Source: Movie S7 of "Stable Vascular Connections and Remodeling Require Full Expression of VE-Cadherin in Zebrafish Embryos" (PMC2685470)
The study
The authors lower the level of VE-cadherin, an endothelial cell-cell adhesion protein, with splice-blocking morpholinos injected at the 1- to 4-cell stage, and ask which steps of blood vessel development depend on it.

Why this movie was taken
It is the control for a matching time-lapse of VE-cadherin morphants. The embryo is Tg(fli1:EGFP), so endothelial cells are green; the matching figure gives the control treatment as a 5-base mismatch morpholino. The embryo is live, anaesthetised and mounted in agarose. Single panel, lateral view of the trunk, anterior to the left. The vessels running up the trunk are the intersegmental vessels (ISVs); the dorsal aorta and, below it, the posterior cardinal vein run along the trunk. Confocal stacks were shown as maximum projections. The printed clock (h:min) runs from 00:00 (28 hours postfertilization) to 08:00 (36 hours); 81 frames, so about 6 min apart if evenly spaced. No scale bar is given.

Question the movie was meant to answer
How do the ISVs, their filopodia and their contacts with neighbouring ISVs behave over this period in a control embryo?

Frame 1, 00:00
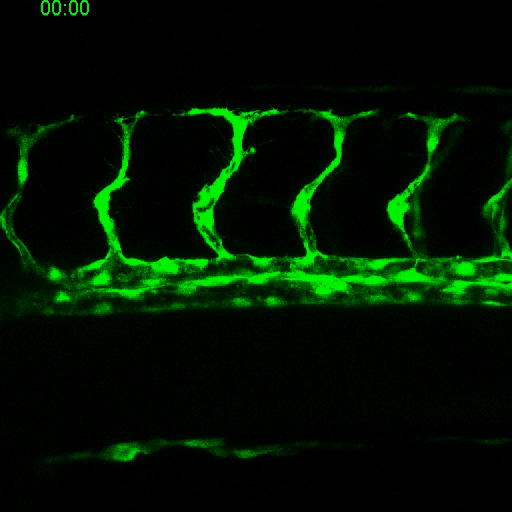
Endothelial cells are building the trunk's segmental circulation. Intersegmental vessels (ISVs) sprout from the dorsal aorta and climb between the somites, each led by a tip cell that explores with actin-based filopodia while stalk cells keep the sprout joined to the aorta. In zebrafish generally, the tip cells then branch forward and backward over the neural tube and join their neighbours, forming the dorsal longitudinal anastomotic vessel (DLAV). Where filopodia meet, VE-cadherin normally gathers into new junctions; contact is thought to quiet protrusion and precede a continuous lumen. This mismatch-morpholino embryo should retain VE-cadherin, so it sets the baseline for how contacts form and whether they last.

At 28 hpf the climb is essentially over and joining has begun. The ISVs are rooted in the aorta and most end in T-shaped dorsal branches. Fine processes nearly bridge some neighbours, while clearer gaps remain elsewhere, notably around the thinner ISV second from the anterior. Filopodia still project from the branches and from the shafts, so the cells remain exploratory. Dark slits within some ISVs could be early lumen or spaces between overlapping cells; fli1:EGFP fills endothelial cells and marks neither junctions nor flow, so touching processes need not yet be adherent.

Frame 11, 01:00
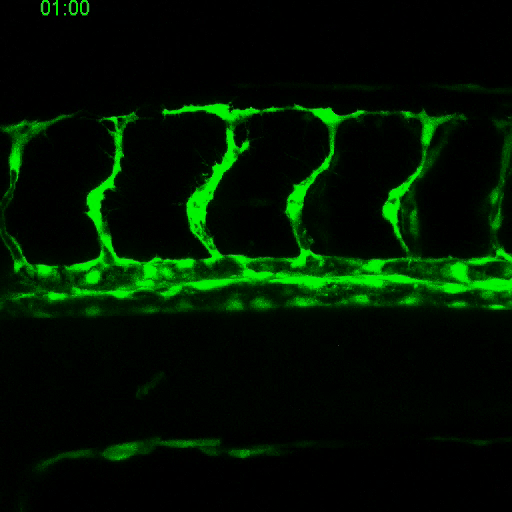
The dorsal branches have turned exploratory contacts into cellular bridges, but not at the same pace everywhere. Between the third and fourth ISVs the last small gap closed within about 12 minutes and the link has since held as a continuous strand. The fourth and fifth extended branches toward each other, met at about 00:30, and stay joined by a thinner strand. Cell body probably flows along the pioneering filopodia, with VE-cadherin stabilising the contact, though cytoplasmic EGFP cannot show junctions. The third ISV's forward branch has thickened while the shaft just below its junction has narrowed, so cytoplasm or a cell is probably shifting dorsally. Its gap to the small-branched second ISV persists, crossed at most by a faint process.

Contact has not silenced the rest of the vessel: short-lived filopodia still probe from the shafts, and the third ISV's side protrusion sends fine processes dorsally. That vessel's mid-shaft slit has broken into small gaps, arguing against a stable lumen there, whereas the first ISV's lower shaft shows two thin walls around a long slit, a better lumen candidate. Behind the third ISV's base, a stalk has appeared across the aorta, possibly rising from the vein.

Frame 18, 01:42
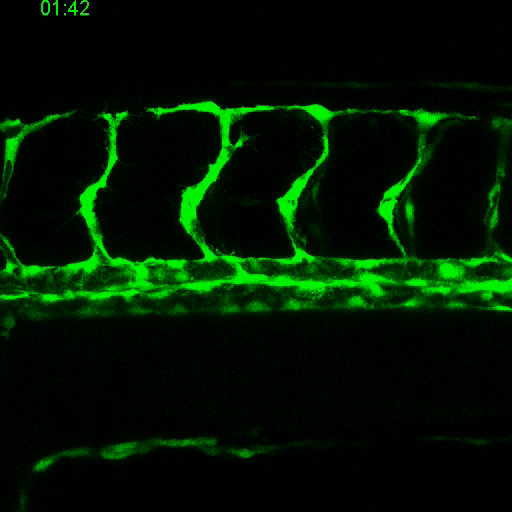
The endothelial cells are keeping the posterior DLAV links while the anterior gap closes slowly. The third-to-fourth strand and the thin fourth-to-fifth strand both stay continuous. The fifth ISV's bulky upper cell mass has moved from the shaft into the dorsal junction, leaving the neck thinner, and its posterior branch has lengthened toward the next vessel. Probably a cell body or nucleus is moving into the future DLAV.

The second ISV made a failed reach: at about 01:12 its rear branch ran a thin process across most of the gap to the third, then withdrew it within about 12 minutes, leaving stubby branches. The third's forward branch crept on, so the gap's net narrowing, by roughly a third, comes mainly from its side. The third vessel's neck has refilled, so its narrowing was transient.

Filopodia come and go on the shafts. The third ISV's ragged mid-shaft edge has smoothed, and a fine process from its side protrusion now reaches the DLAV in most frames, so a second contact is starting there. Behind this vessel's base, fine processes rise from the aortic roof beside the stalk, probably the tip of a venous sprout. In zebrafish these leave the vein at about 30 to 32 hpf (PMC6737902).

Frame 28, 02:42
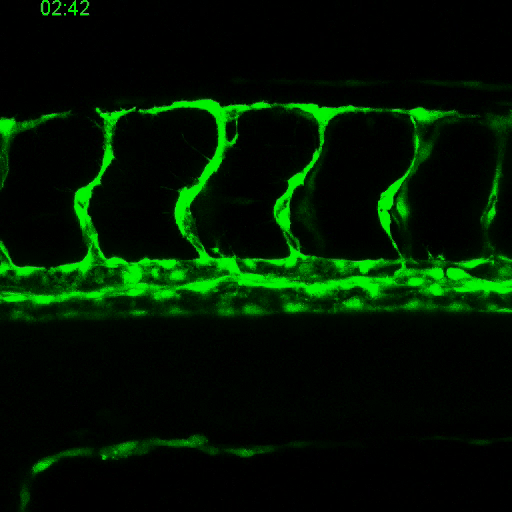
The endothelial cells have converted one exploratory protrusion into a lasting contact and are closing the anterior DLAV gap. The thin process joining the third ISV's side protrusion to the DLAV has thickened and persisted, so it now closes a small loop beside the parent shaft. The loop probably reflects adhesion between cells of the same vessel, though the projection could hide a separation in depth.

The second ISV supplies much of the final reach to the third. At about 02:24 a faint thread across the gap filled within one frame interval, and only a hairline break now separates the two branches. Its anterior gap to the first remains open. The fourth-to-fifth link has thickened, consistent with cytoplasm filling an established bridge.

Long filopodia still extend from the third shaft, so joining has not silenced it. The fourth ISV's mid-shaft slit has become clearer and lasted several frames, perhaps early lumen or a space between cells. At the third ISV's base, the sprout from the stalk across the aorta has thickened and keeps probing along the roof beside the shaft. Similar fine processes now rise from the posterior aortic roof, behind the fifth ISV; their vessel of origin is unclear.

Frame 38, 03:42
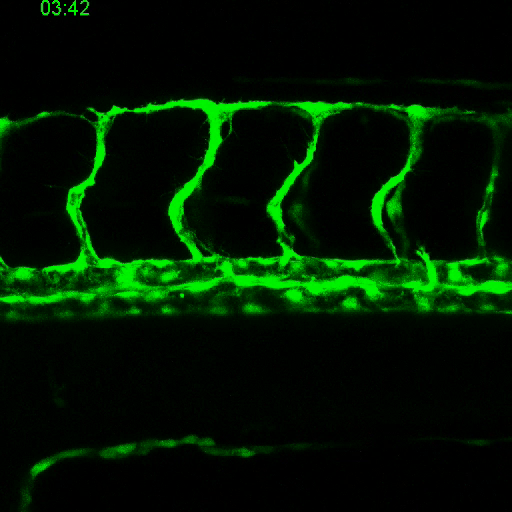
The endothelial cells have joined the second ISV to the third and then to the first. The second ISV's posterior branch met the third's tip within about 6 minutes, and the link has since stayed continuous. On its anterior side, the second ISV's filopodia reached forward while the first's branch extended back; since about 03:20 they appear to touch through a thin strand, although adhesion is unproven.

Behind the fifth ISV, the fine processes on the aortic roof now look like the tip of a venous sprout: a thick stalk rises across the aorta from near the vein, with filopodia at its end. It follows the sprout already present behind the third ISV's base, whose fine strand now runs up along that vessel's rear flank. In zebrafish, such secondary sprouts leave the posterior cardinal vein around this age and become venous ISVs or lymphatic precursors.

The second ISV's lower shaft has begun to resolve into two walls around a narrow dark slit, since about 03:00, perhaps an opening lumen. The fourth's mid-shaft slit has largely disappeared, so that space was not stable. The third's side loop persists, and its shaft still extends transient filopodia.

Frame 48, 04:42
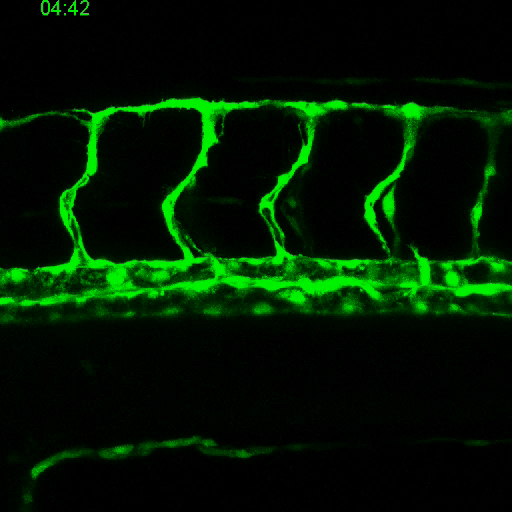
The ISV walls are separating further, probably early lumen formation. In the second ISV, the slit that was narrow and confined to the lower shaft has widened and spread up past the mid-shaft bend. The fourth's slit, faint and variable during the interval, is now a distinct split above the aorta, so the case for a lumen there strengthens again. Cells lying side by side could look the same, and no flow is visible.

The DLAV links all hold. The first ISV's shaft has left the view, but the thin strand from its branch persists and forks where it meets the second ISV, which favours a real attachment. The fourth ISV sent fine processes dorsally from its upper shaft, and one has thickened until it appears to close a narrow side loop with the DLAV, much as the third's did. The third's loop has meanwhile thinned, and its lower attachment looks tenuous, so such self-contacts may not last.

The posterior sprout has barely advanced. At the third ISV's base, the strand from the stalk over the aorta has become a continuous line against the vessel's rear flank, so this first venous sprout has probably made contact.

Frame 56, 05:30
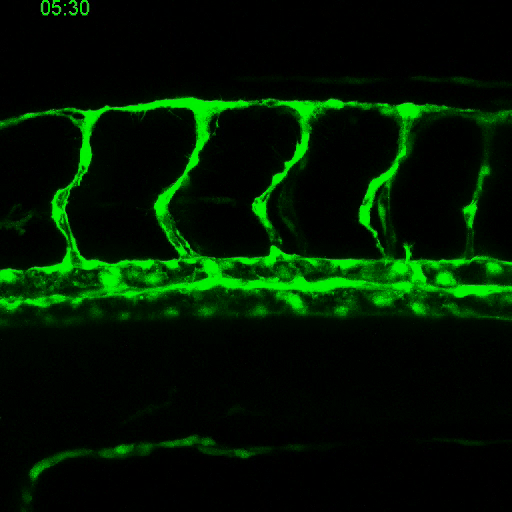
The endothelial cells are keeping the links between vessels while shrinking the contacts a vessel made with itself. The first-to-second DLAV strand has thickened and still forks at the second ISV. Meanwhile the fourth's side loop has been drawn back into its shaft, and the third's has narrowed to a small ring, its outer strand thin and beaded and its lower attachment faint. Bridges that carry cell body from two vessels are probably reinforced by junctions, while self-contacts are retracted or absorbed.

Wall separation remains uneven. The second ISV's long slit persists up to its bulky upper cell, supporting a lumen there. The third's lower shaft now shows several parallel edges, either an opening lumen or the presumed venous strand lying closer against it. The fourth's slit has gone again, its lower shaft narrowing to a faint strand above a cone on the aorta. In other zebrafish embryos, ISVs losing their aortic connection also thin to a membrane strand, collapse and reconnect (PMC6737902), so an unstable root is as likely as a closing lumen.

Fine filopodia still hang from the DLAV, so protrusion continues beside joined vessels. The posterior sprout's forked tip keeps probing near the fifth ISV's base without net advance.

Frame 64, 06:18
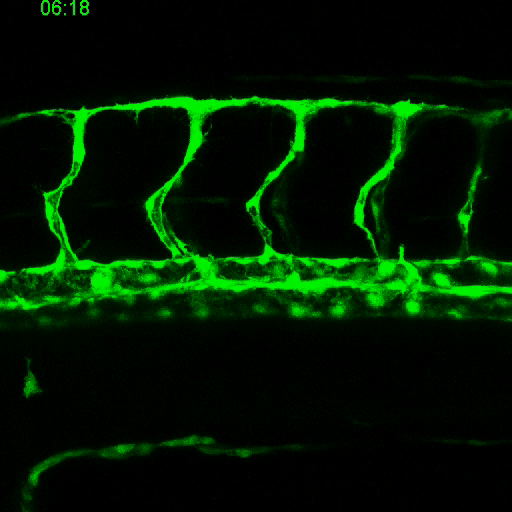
The ISVs are still opening along their lower shafts, while the DLAV links hold without a visible break. In the third ISV, dark clefts between its parallel edges have lengthened from near the aorta toward the mid-shaft bend, and the second's long split persists. The fourth's lower shaft has again widened into thin walls around a gap since about 06:00, so the closure was reversible. Lumens probably open and collapse before flow stabilises them, although no flow is visible. The fourth's upper cell body has meanwhile gathered into a bulky segment below the DLAV with an abrupt lower edge.

The third ISV now appears to stand on two feet, one on the aorta and one continuous with the stalk from the vein, so one cleft may separate two strands. In other embryos most ISVs pass through such a three-way connection, whether they end as artery or vein (PMC6737902). The posterior sprout's fork has reduced to one spike without net advance.

The third's side ring has broken down to a short process on the shaft, and a DLAV filopodium lengthened and shortened within minutes, so stable links still coexist with protrusion. Separate branched cells near the second ISV and over the yolk change shape and position rapidly; they are probably fli1-expressing myeloid cells, not vessel sprouts.

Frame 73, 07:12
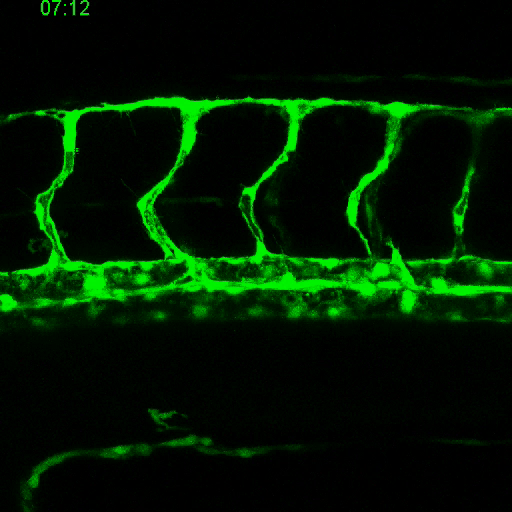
The ISVs' split regions are extending, strengthening the case for lumen formation. In the second ISV, the wider, thin-walled stretch beneath the bulky upper cell has grown dorsally, and the sharp drop in EGFP at its top has climbed by about a tenth of the vessel's height since 06:18. A moving edge suggests that the bulky cell is being thinned or hollowed from below, more than a fixed boundary between cells. The fourth's lower shaft has stayed open and its gap now runs from the mid-shaft bend almost to its aortic cone. The third's has broadened with a mottled interior, so one tube cannot be told from two overlapping strands; its base remains continuous with the stalk over the aorta. No flow is visible.

The posterior sprout stalled for most of the interval, then thickened and leaned toward the fifth ISV's base, probably as cell body entered it; contact is not clear.

The DLAV links hold while thin filopodia still extend from the DLAV and the third's bend. The third's last self-contact remnant was absorbed by about 06:50. Ragged processes appeared briefly along the second ISV as a wandering cell reached it, then vanished, suggesting myeloid contact rather than sprouting.

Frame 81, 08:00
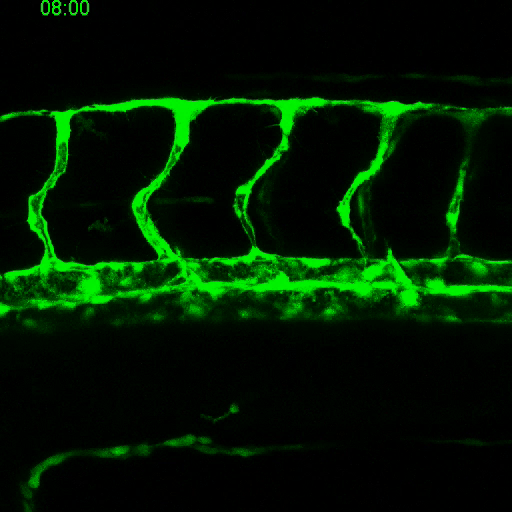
The endothelial cells are extending the thin-walled part of the second ISV dorsally, probably as its lumen expands. The wide region has advanced further into what was the bulky upper cell, with the EGFP drop still climbing at its top. The fourth's lower split persists while its neck narrows below the DLAV and a short side process appears. The third has opened a fine slit above its bend, but its mottled lower shaft has filled in, so cell rearrangement or strand overlap remains possible.

The posterior sprout has narrowed to a spike without clear contact with the fifth ISV. The two prongs joining the first ISV's branch to the second have drawn together, leaving only small openings. A wandering cell passed the second ISV's base without leaving a branch, supporting a myeloid identity.

Over eight hours, this control's DLAV links, once firmly formed, lasted and most thickened, while self-contacts regressed. Filopodia beside the second and third ISVs became sparser, from about eight detectable per frame in the first two hours to two or three between 04:00 and 07:00, but never stopped, and fresh ones still appear along the DLAV. This suggests adhesion stabilises contacts without silencing whole vessels. Junctions and flow remain unseen.

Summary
Endothelial cells that sprouted from the aorta link neighbouring ISVs by extending filopodia, making contact and filling the contact with cell body. At 00:00 most ISVs ended in T-shaped branches with gaps between them. The third-to-fourth link closed by about 00:12 and a thin fourth-to-fifth strand by about 00:30. The second ISV reached for the third and withdrew at about 01:12, nearly bridged the gap at 02:24 and joined it by 02:48; a thin first-to-second strand followed at about 03:20. By 08:00 they formed a continuous-looking DLAV. VE-cadherin probably stabilises these contacts, but junctions were not labelled.

The walls of several ISVs separated, probably as lumens formed, earliest anteriorly: the first ISV's lower shaft was split by 00:42 and the second's from about 03:00. The second's opening lasted and spread dorsally to 08:00, whereas the fourth's appeared, closed around 05:30 and then stayed open from about 06:00. Meanwhile, presumed venous sprouts rose across the aorta: one, visible by 01:00, seemed to contact the third ISV's base by about 04:30, and another, from about 02:42, stalled near the fifth's. Blood flow was not visible.

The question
In this control embryo, neighbouring ISVs made contacts that showed no visible break once firmly formed, and most thickened. Before that, reaching was tentative: one long process withdrew, and the second-to-third bridge kept a hairline gap for about 20 minutes before it filled. Filopodia were most evident in the first two hours on branches and shafts, then fell to roughly a third as many beside the second and third ISVs, yet some remained on the DLAV and shafts to 08:00. Contact therefore did not abolish protrusion.

The movie answers the descriptive question clearly for contacts between neighbours, but only roughly for filopodia, whose finest processes escape counting. It cannot show adhesion itself. In the study's matching morphant movie, one link present at 01:00 had opened by about 02:00 and rejoined by about 03:20, and large side loops persisted to 08:00; with one embryo each, this points to VE-cadherin's role without proving it.

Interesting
1. Side protrusions of the third and fourth ISVs appeared to close loops with the DLAV (from about 01:40 and 04:30), which then regressed, the last by about 06:50. Endothelial cells may prune redundant self-contacts, and the loops that persist in the morphant movie suggest this could need VE-cadherin. Confidence is moderate for the regression, because projection could mimic closure, and low for the cause. Test with a junction reporter such as ZO-1 in single optical sections, in several control and morphant embryos.

2. The fourth ISV's lower shaft opened, thinned to a faint strand at about 05:30 and reopened, while the second's split lasted. Lumens may open reversibly before flow stabilises them, or the vessel's aortic root may itself be unstable, as in ISVs that will become veins, which thin, collapse and reconnect there (PMC6737902). Confidence is low to moderate, since separating cells look alike. Test with a membrane or apical marker, dye angiography, blocked heartbeat and longer imaging of the aortic root.

3. Two presumed venous sprouts behaved differently: one contacted the third ISV's base by about 04:30, leaving that vessel apparently joined to both aorta and vein, while the later one probed without clear contact through 08:00. Contact does not settle fate, since most ISVs that stay arterial also connect transiently to a secondary sprout (PMC6737902), so the difference may be timing alone. Confidence is moderate for venous origin, low for fate. Test by photoconverting vein cells, adding a Prox1 reporter and imaging for longer.

